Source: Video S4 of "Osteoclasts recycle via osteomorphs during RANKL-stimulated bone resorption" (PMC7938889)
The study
The authors image osteoclasts, the bone-resorbing cells, by two-photon microscopy through the tibia of live anaesthetised mice, and manipulate RANKL signalling. The mice are bone marrow chimeras with one red and one green donor; cells carrying both colours on the bone surface are taken as osteoclasts.

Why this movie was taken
To follow osteoclasts after treatment with soluble RANKL (sRANKL), in the animal and then in a dish. First part, in vivo: red is tdTomato in LYSM-expressing (myeloid) cells; green is GFP, labelled CSF1R in the frames (the video legend instead says BLIMP1). It runs as a maximum projection, then tracking overlays (yellow lines trace cell processes), then a single z plane with a crop and 3D rotation. Scale bar 25 µm. Last part, in vitro: confocal imaging of mouse bone marrow macrophage cultures grown with RANKL and M-CSF; wheat germ agglutinin (WGA) shown in red pseudocolour, Hoechst (nuclei) in blue. Scale bar 50 µm. Clocks are hh:mm:ss; the in vivo and in vitro parts are separate recordings, so times do not run on between them.

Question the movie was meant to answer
How do the shape, position and contacts of osteoclasts change, if at all, after sRANKL, and is behaviour similar in vivo and in culture?

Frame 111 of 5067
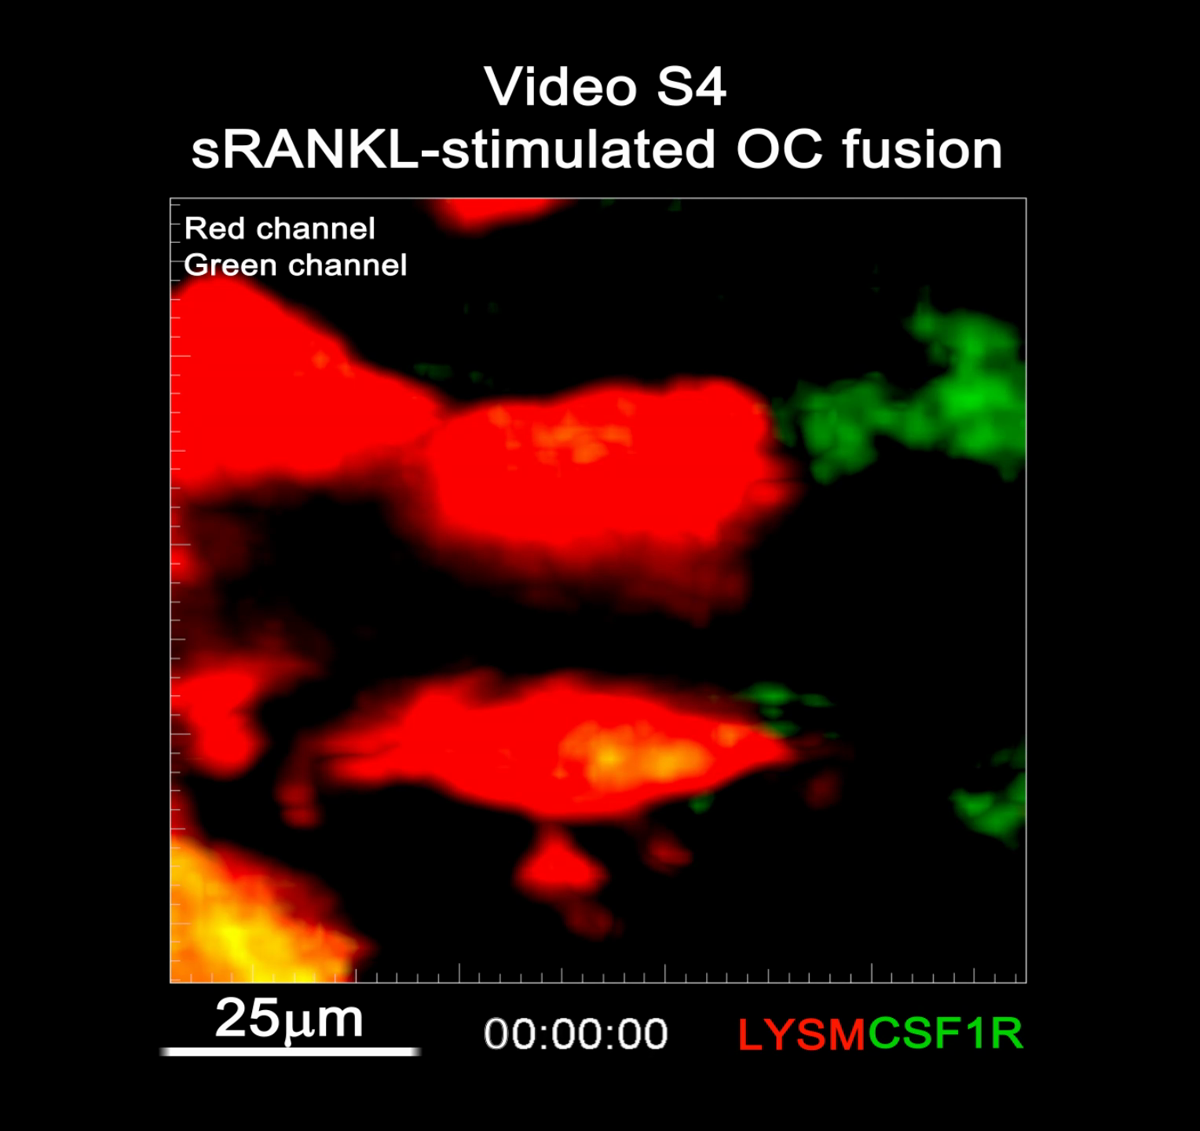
Osteoclasts are multinucleated cells that form when myeloid precursors fuse on bone. M-CSF, acting through CSF1R, keeps the precursors alive, and RANKL, acting through RANK, drives their differentiation and the fusion machinery; mature cells then seal onto bone and secrete acid and proteases such as cathepsin K. In this chimera, tdTomato and GFP come from different donors, so a cell carrying both has probably mixed cytoplasm by fusion, although engulfed material could also add the second label. The experiment asks whether extra soluble RANKL makes osteoclasts change shape, move or join; the title names fusion, but one time point cannot show it.

At time zero, two large, elongated tdTomato-positive cells, roughly 35 and 45 µm long, lie side by side with a clear gap between them. The lower one contains concentrated GFP patches and the upper only a faint trace, while a cell at the lower left carries both labels strongly, so these are the likely osteoclasts. The lower cell tapers at its ends, with small tdTomato-positive protrusions or fragments along its underside. The upper cell already abuts a tdTomato-positive neighbour, and a GFP-only cell sits near its other end. Because this is a projection, overlap could be stacked cells and contact does not prove continuity.

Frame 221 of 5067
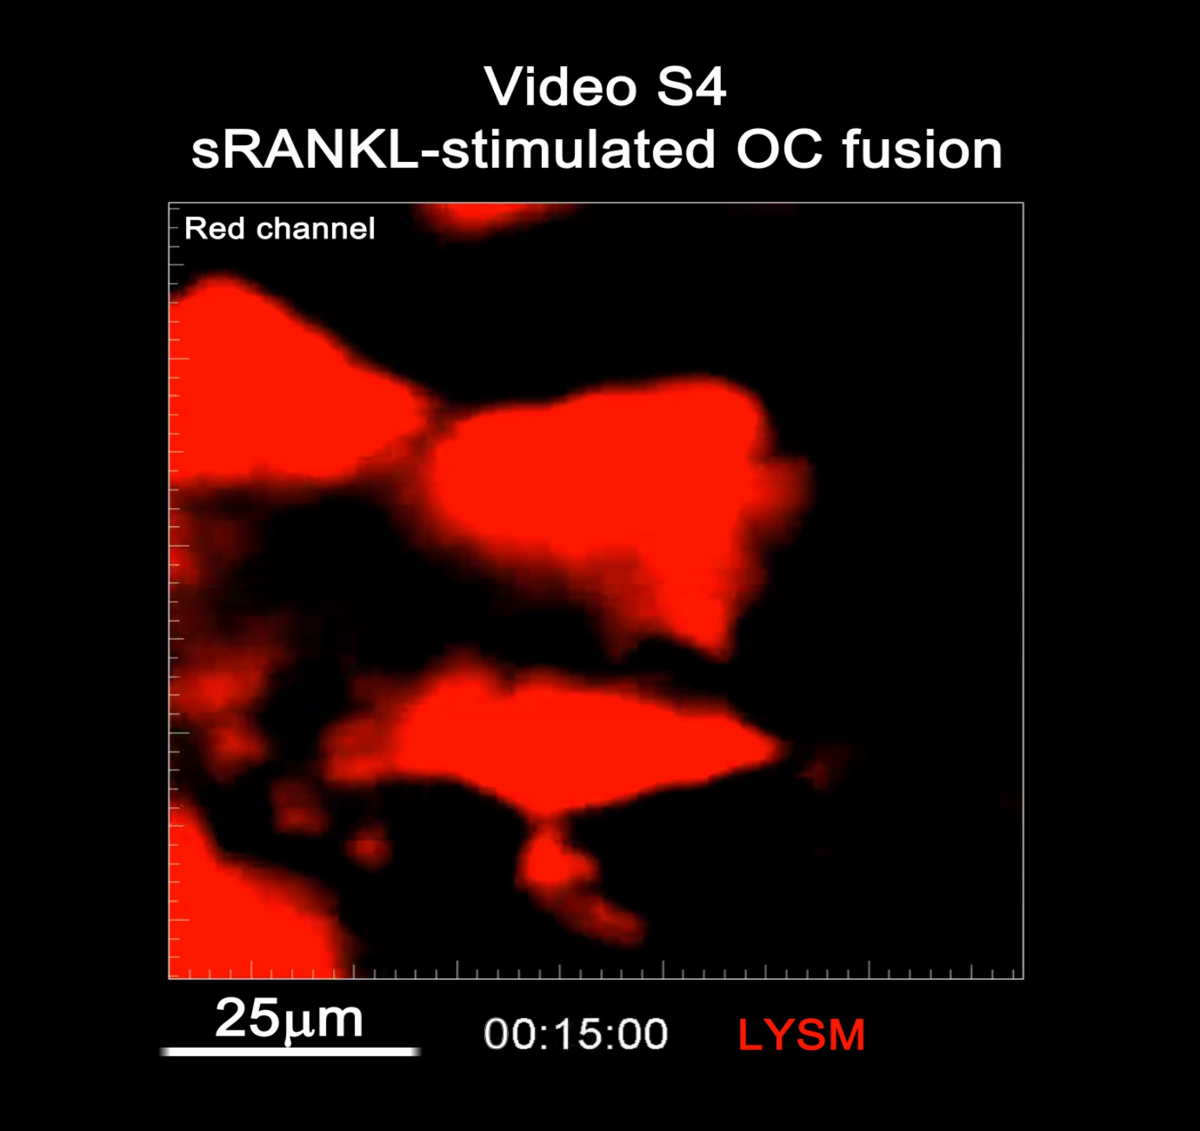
The upper osteoclast is pushing a process toward its neighbour, closing part of the gap without touching it. At time zero this flank was only a faint, broad lobe. By 6 minutes tdTomato has begun to concentrate at one corner, and by 15 minutes it fills a tapered protrusion whose tip has advanced about 4 µm, leaving roughly 4 µm to the lower cell. Probably actin assembly drives the edge forward and cytoplasm flows into it; RANK signalling through Src and Rac can promote this in cultured osteoclasts. Cytoplasm shifting in depth could also brighten a projection.

The lower cell keeps its body in place, while its underside process is now visibly joined by a narrow stalk and reaches further out, and its opposite tapered end has shortened. This is local remodelling rather than migration, and no fusion has occurred between these two cells. Only tdTomato is shown now, so the missing GFP is not a loss of expression.

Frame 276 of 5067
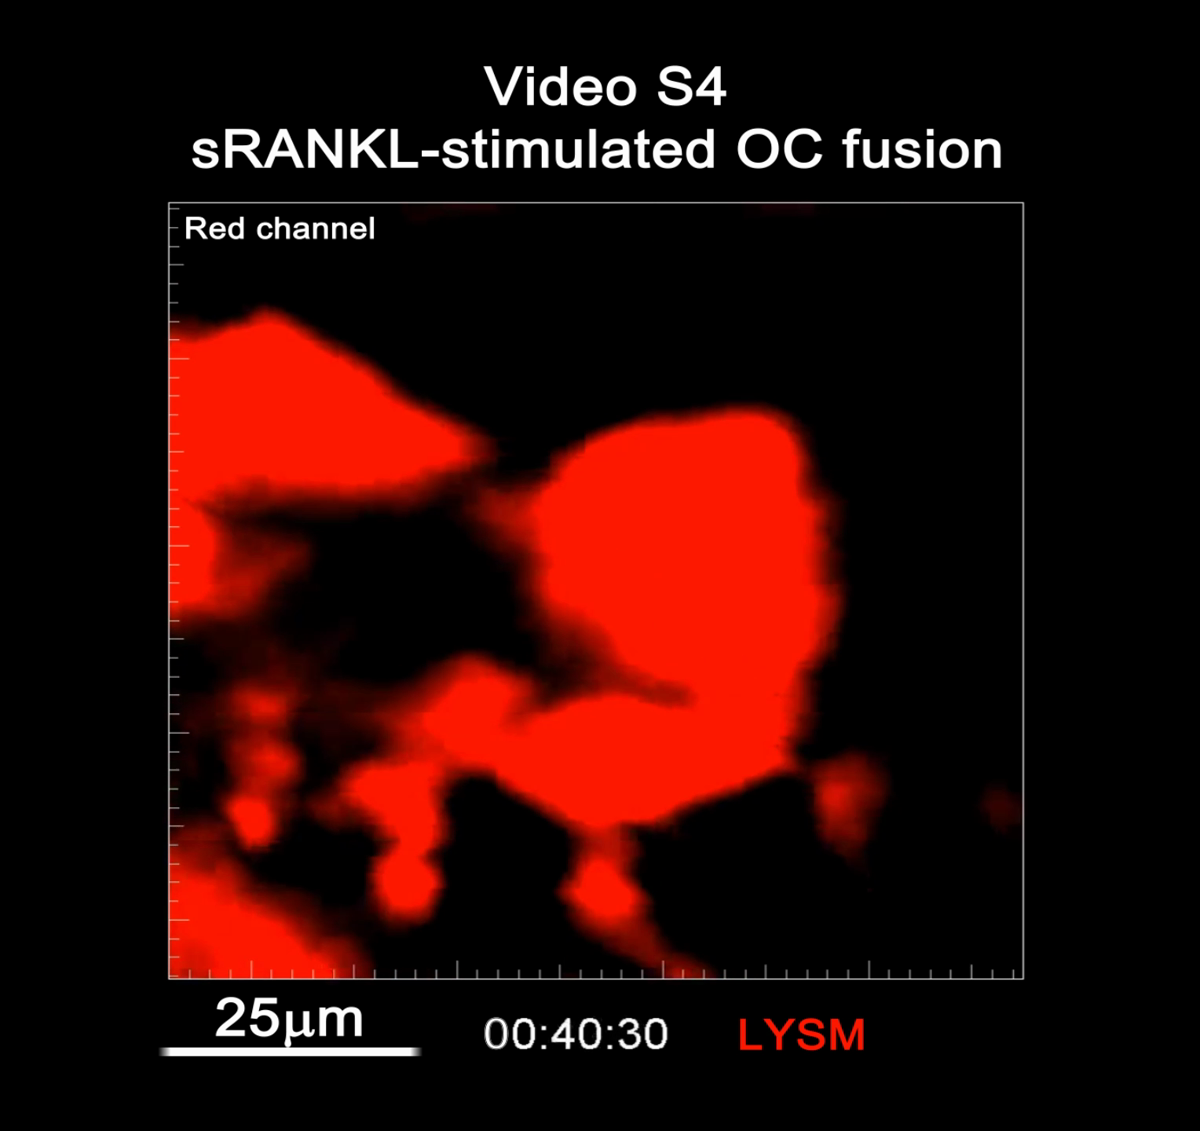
The two osteoclasts appear to be joining, after a long approach and then an abrupt change. The upper cell's process comes within about 2 to 3 µm of the lower cell by 18 minutes, and it broadens while a thin gap persists. Faint tdTomato first spans the gap at the process tip by about 33 minutes, still only a few micrometres wide. By 40.5 minutes a bright bridge about 8 to 10 µm wide links the bodies beside a remaining cleft. Cells fusing elsewhere show a similar pattern, in which actin-rich protrusions press membranes together and proteins such as DC-STAMP help make them fusion-competent, before a pore too small to see here opens and widens.

The upper cell has also become rounder and pulled back from its other neighbour, leaving a faint tether, so that contact did not lead to lasting union. The lower cell has lengthened a beaded process beneath it.

Fusion is not yet proven: both cells carry tdTomato, so overlap would look similar. A tdTomato-positive cell at the edge of the field fades in the same step, so a shift in depth probably exaggerates the sudden widening.

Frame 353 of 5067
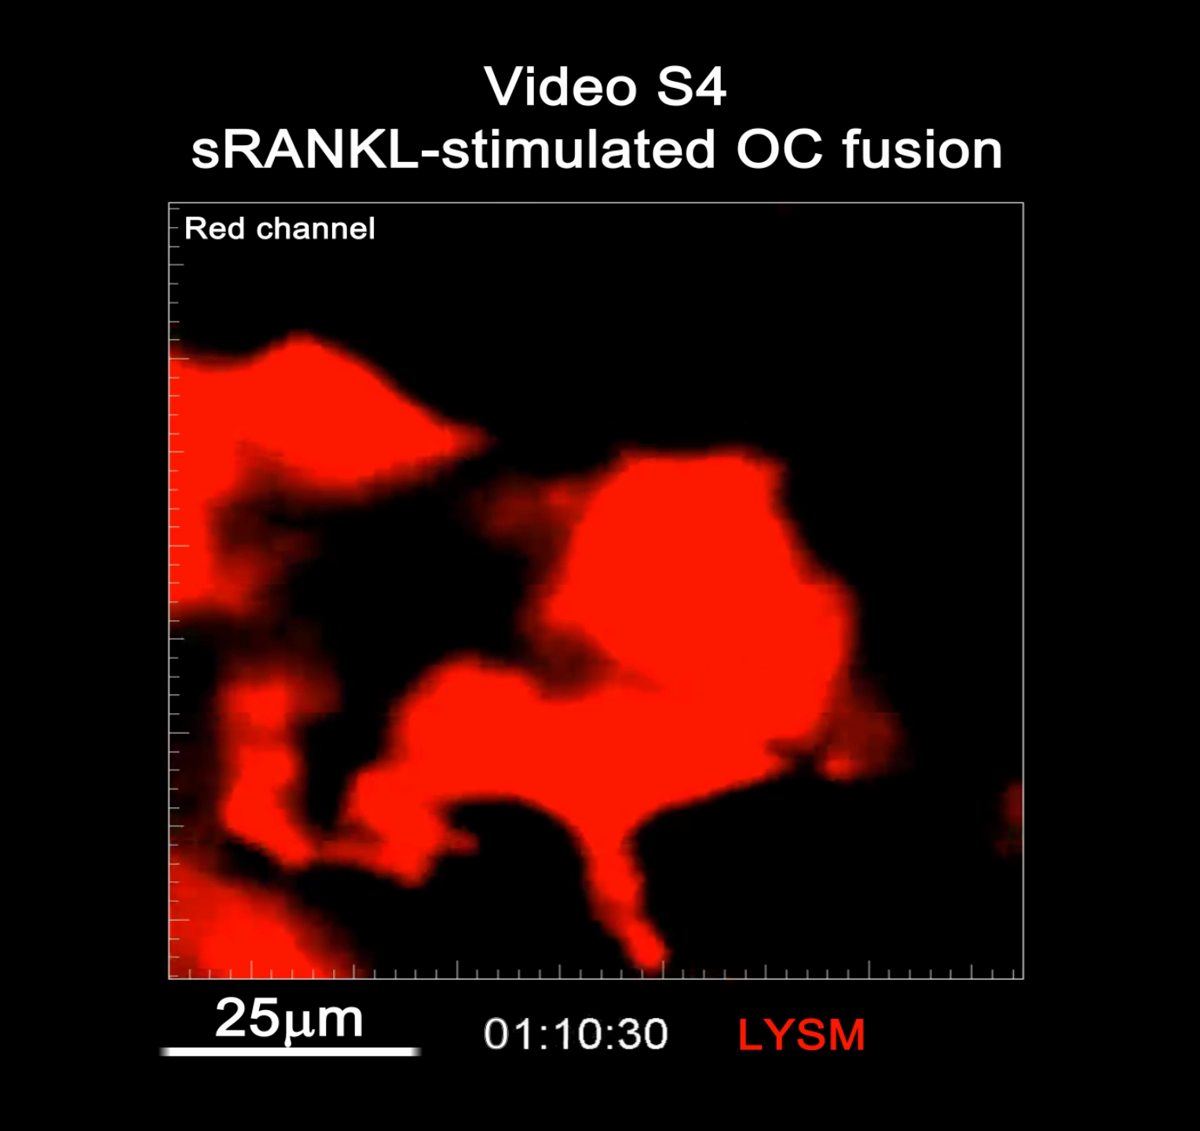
The two osteoclasts make contact, part, then establish a broader and more lasting junction. The bridge narrows by 45 minutes and a faint cleft runs across the whole interface at 48 minutes, so the join I described at 40.5 minutes was not yet stable fusion. It was more likely adhesion or overlap, although a real connection could also have reversed. The cells rejoin by 55.5 minutes across a partial cleft, and from 60 to 70.5 minutes tdTomato is continuous over about 15 µm, with only a notch left. That persistence favours fusion, probably with cortical actin clearing as pores widen, but cytoplasmic mixing remains untested because both cells carry tdTomato.

The lower cell remodels too: its beaded underside process becomes a smooth, tapered extension, probably as cytoplasm redistributes along it. By 67.5 minutes its other foot meets a nearby tdTomato-positive process through a thin strand, a possible second partner.

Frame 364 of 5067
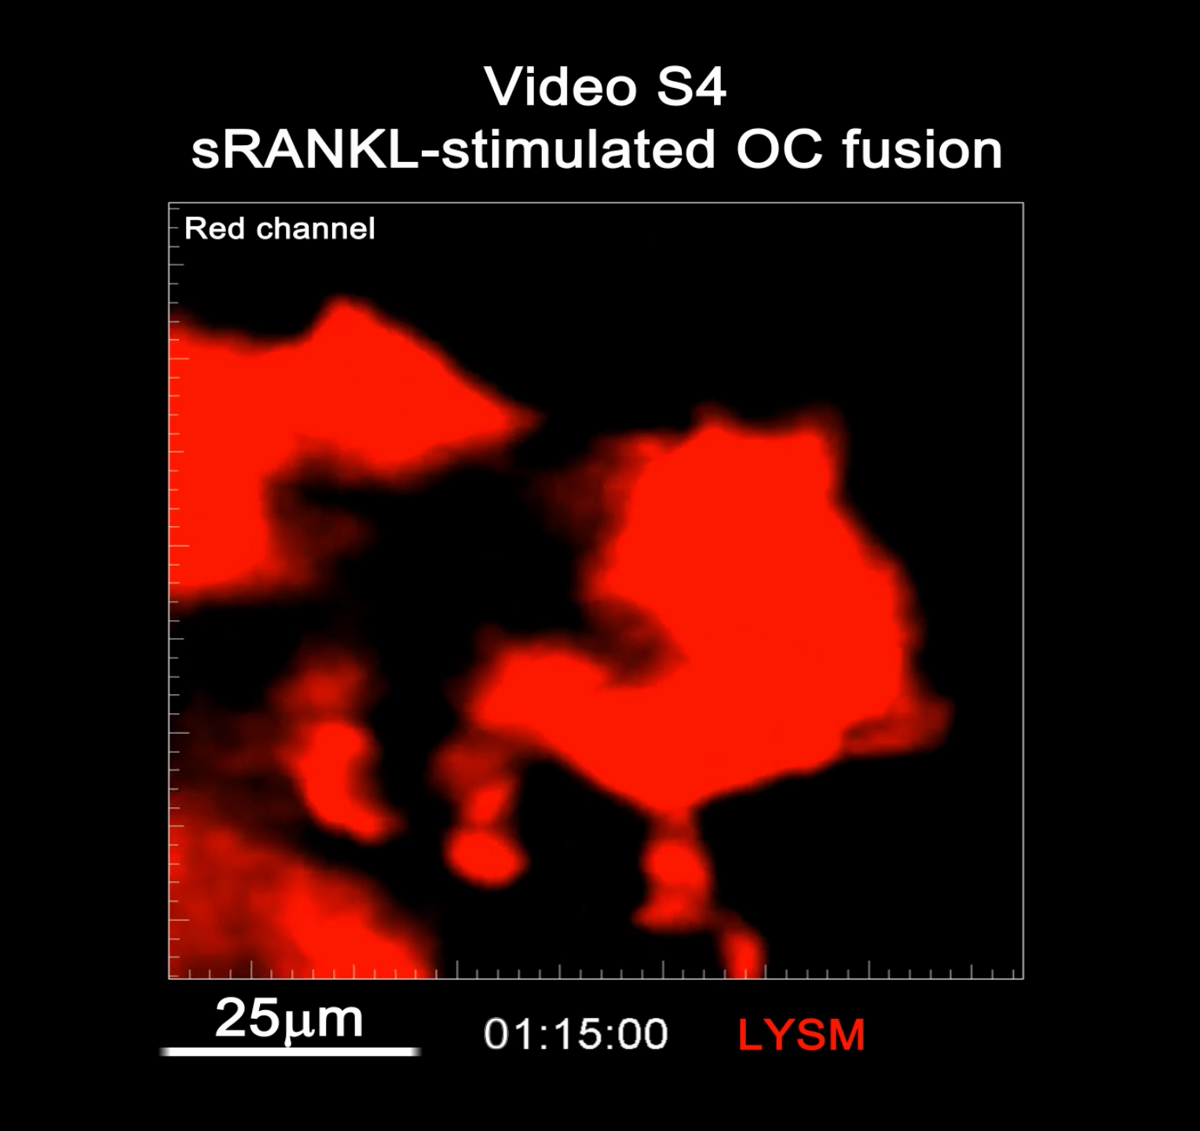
The union between the two osteoclasts holds, while their more slender contacts prove temporary. The shared border still carries unbroken tdTomato and is slightly broader, roughly 20 µm between the notch and the far edge. The lower cell's flank now slopes straight into a common V-shaped body. Cytoplasm is probably redistributing through a widened opening as the two cortices begin to act as one, but tightly overlapping cells could look the same.

The lower cell's foot has lost its thin strand to the neighbouring process, leaving a gap of about 5 µm, so the possible second partnership did not last. Its foot has become a bulb on a faint neck, and its smooth underside process is beaded again. Local actomyosin contraction or cytoplasm draining toward the body could produce this. All of this appears as one abrupt step, with every cell shifting about 6 µm together, so tissue drift and a focus change may explain part of the thinning, and the shift is not migration.

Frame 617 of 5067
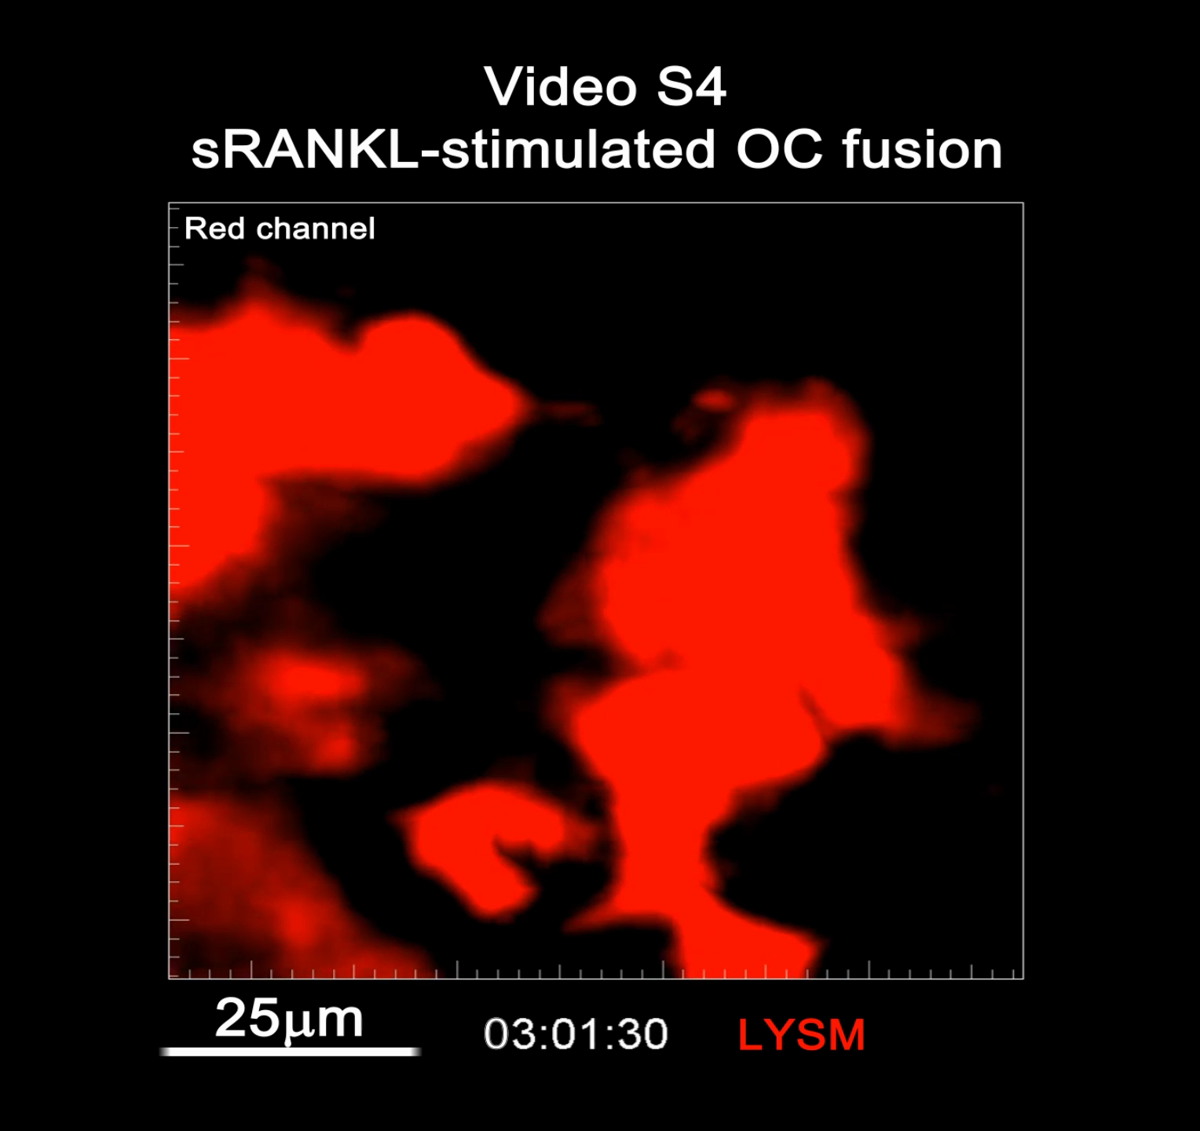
The two osteoclasts separate visibly once more and then rejoin, so the union I described as holding at 75 minutes was not yet secure fusion. By 94.5 minutes a thin cleft crosses nearly the whole interface, and the lower cell draws into a spindle. A narrow bright bridge is back by 1:42:00, about 7 µm wide by 1:45:00, and it widens to roughly 15 to 18 µm between 2:24:00 and 2:39:00. It still spans 12 µm or more at 3:01:30, with clefts at both edges. This fits repeated adhesion before membranes merge, or partial fusion, but stacked cells remain possible.

The lower cell meanwhile thickens its beaded underside process into a column about 9 µm wide, continuous with tdTomato-positive material below. Its foot's bulb spreads, becomes hooked from about 1:57:00, and stays in place as a C-shaped body while its link fades, so it probably arises from the foot rather than moving in. The pointed neighbour reaches the upper cell with a thin process near 2:16:30 and almost again at 2:39:00, then withdraws, so that contact does not last. A second bulb shows beneath the lower cell from 2:46:30 to 2:54:00 and then drops from view.

